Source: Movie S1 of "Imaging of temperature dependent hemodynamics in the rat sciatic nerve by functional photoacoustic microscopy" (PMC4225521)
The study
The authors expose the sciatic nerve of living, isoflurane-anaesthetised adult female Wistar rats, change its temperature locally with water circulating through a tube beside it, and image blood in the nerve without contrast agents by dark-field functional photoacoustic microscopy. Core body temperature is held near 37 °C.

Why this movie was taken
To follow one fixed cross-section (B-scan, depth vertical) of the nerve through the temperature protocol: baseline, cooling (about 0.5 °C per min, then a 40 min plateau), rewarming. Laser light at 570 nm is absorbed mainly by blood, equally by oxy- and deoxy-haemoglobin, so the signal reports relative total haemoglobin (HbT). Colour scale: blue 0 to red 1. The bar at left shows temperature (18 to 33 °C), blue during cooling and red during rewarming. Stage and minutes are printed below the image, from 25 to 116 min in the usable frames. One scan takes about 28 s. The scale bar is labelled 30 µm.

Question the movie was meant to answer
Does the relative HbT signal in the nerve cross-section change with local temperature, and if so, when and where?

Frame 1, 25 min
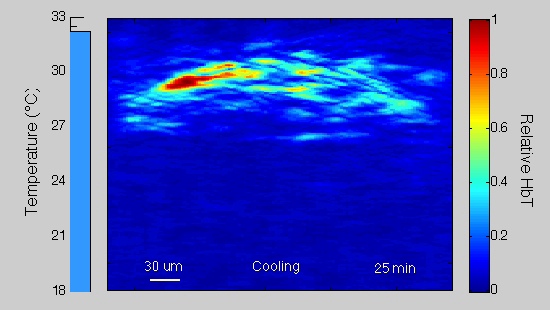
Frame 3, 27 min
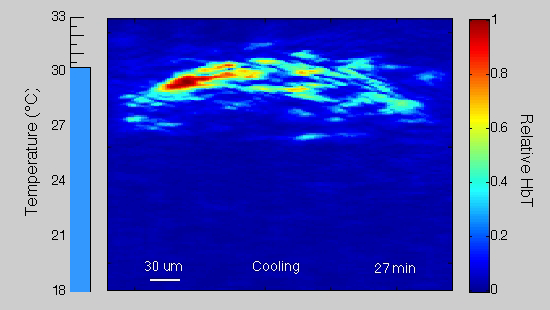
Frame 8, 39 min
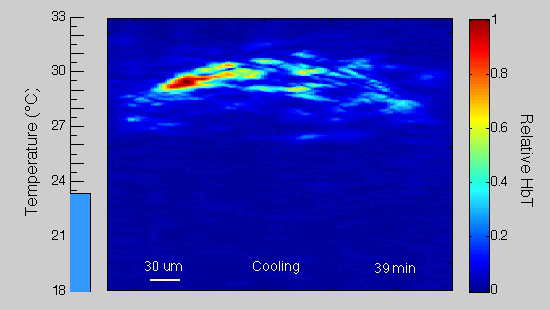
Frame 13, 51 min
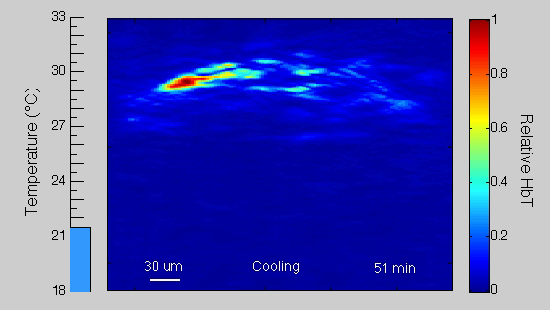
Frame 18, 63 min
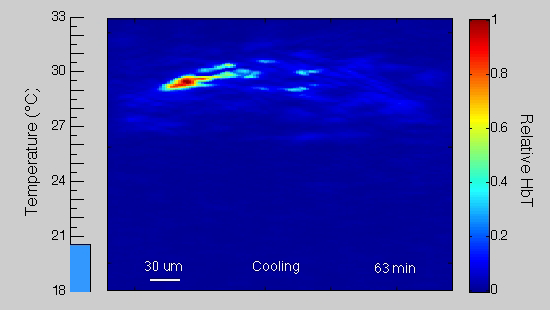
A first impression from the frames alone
All vessels and the vessel-free background follow one brightness curve, with persistent speckle in each of two blocks of frames. Seen: within frames 1-22 and again within frames 23-45, streaks of equal starting strength reach the same value on both flanks, at the crown and deep. The depth below the nerve, where no vessels are seen, dims and brightens too, and its fine speckle keeps its pattern. Established: independent scans of living tissue should carry fresh noise, and arterioles, venules and capillaries differ in contractility, so exact co-variation is unexpected. Inference: the frames may be interpolated or rescaled from very few acquisitions, or changed by a common gain. A uniform physiological fall could account for the vessels but not easily for the fixed background. The frames do not show why the data look like this, and this decides how much of every other finding is vascular.

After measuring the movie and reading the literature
Nerve-cooling movie is two images repeatedly recoloured
The movie seems to show blood fading from a cooled rat nerve and returning, but in all 36 distinct frames that could be tested against a reference, the picture, noise included, is one of just two images passed through a different colour curve, so the gradual change is not evidence of vessels responding.

What could not be tested comes first: raw scans, a phantom and a second movie are unavailable, and the figure stills could not be measured. Everything below concerns one movie of one nerve section.

The movie is offered as haemoglobin in a rat sciatic nerve fading with cooling and returning with warming. The first reader suspected that all pixels follow one brightness curve with frozen noise. The pixels bear this out.

Of 45 frames, 38 are distinct. Taking frame 1 and frame 45 as references for the two blocks leaves 36 to test. In 36 of 36, a pixel's reference colour predicts its later colour with R2 of at least 0.988, mostly above 0.998 in block 1, with a median error below one grey level. In 36 of 36, left flank, crown, right flank and depth leave no regional residual above half a grey level. Vessels of different kinds should diverge (established knowledge); none does, with about 5% the smallest local change the test would show.

Noise settles it. In the vessel-free depth, fine noise correlates at 0.90 or more for every pair within a block and at 0.05 or less for every pair across blocks. Slight added noise would lower it visibly. A shift-tolerant search finds no common noise across the join, while the same search recovers a shifted copy at 0.98. The weaker cross-block colour prediction is not proof by itself, because a 2-pixel misregistration lowers it as much.

The curves are not a common gain: the hottest pixel stays near full scale in all 45 frames while mid-tones fall about fivefold, and straight-line and gamma fits are worse in 36 of 36, though with fewer parameters. Laser energy, coupling or temperature-dependent photoacoustic yield (PMC5861112) cannot produce that with frozen noise.

Conclusion, about 95% likely: two source cross-sections, each shown through a series of colour curves under an unchanging colourbar. Seen: one curve per frame and frozen noise. Untested: which tool, why, and whether the curves follow measured values. That colour nodes were moved is clear in only 4 of 8 pairs.

The paper does not mention it in text or in its three figures. Its group curve (Figure 3B) is separate and not judged here. Uneven, undeclared display adjustment is a known problem (PMC7849301); only this diagnosis is new. Consequence: thinning, order of loss or regional timing read within either block carries no vascular information.

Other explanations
1. Spatially uniform physiological fall in haemoglobin as the cause of the frame-to-frame change (about 0.01): predicts fresh noise and a stable background. Against it: noise correlation 0.94 or more to the reference in 36 of 36, and a background that dims too.
2. Common gain: laser energy, coupling or Grüneisen factor (about 0.01): predicts a straight line and fresh noise. Gain rms is up to 0.167 while a bent curve stays at 0.018 or less. For it: Grüneisen dependence on temperature is real (PMC5861112) and remains a confound for Figure 3B. In frames close to a reference the shape test alone discriminates weakly.
3. Per-frame autoscaling of independent scans (below 0.01): could hold the peak at 1, but noise would be fresh; clipped-linear rms up to 0.085.
4. Codec carry-over as the whole story (about 0.02): could freeze unchanged areas and may contribute to identical backgrounds (frames 3-6), but cannot make vessels that change strongly obey one lookup. The codec itself could not be examined, since only decoded PNGs are available.
5. Interpolation between a few scans (about 0.02): noise correlation should decay and pixels spread off the curve; neither is seen, and the blocks meet abruptly with no shared noise. Interpolation of display curves, rather than scans, is part of the favoured explanation and is not excluded.

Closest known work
PMC7849301 (opened at passages), nearest: says contrast changes are acceptable only if, among other conditions, applied equally to all conditions and stated. Same: uneven display adjustment that misleads. Differs: still images, not a recoloured time course. PMC4941872 (opened at passages): classes of inappropriate image duplication. Same: one image standing for several conditions. Differs: still figures only; this paper is not named in the passages read. PMC5861112 (opened at passages): temperature-dependent Grüneisen factor; bears only on the gain rival. PMC4225521 (source, read in full): same movie, not described this way. PMC7595127 and PMC5852055: abstracts only, not opened. One search found no correction to the source paper. Left as new: only the diagnosis of this one movie.

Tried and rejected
First colour decode was wrong at the blue end; redone. Gain, clipped linear and gamma curves fitted worse in 36 of 36 frames. The claim that curve knots sit at colourmap corners is only partly upheld (4 of 8 clear). The cross-block prediction drop was first read as proof of divergence; a 2 px shift gives the same drop, so a shift-tolerant noise search replaced it. An earlier statement that block 2 vessel R2 is at least 0.991 came from a subset; across all frames the minimum is 0.988. Pixel test of Figure 3A not possible: figure files are not in the sandbox.

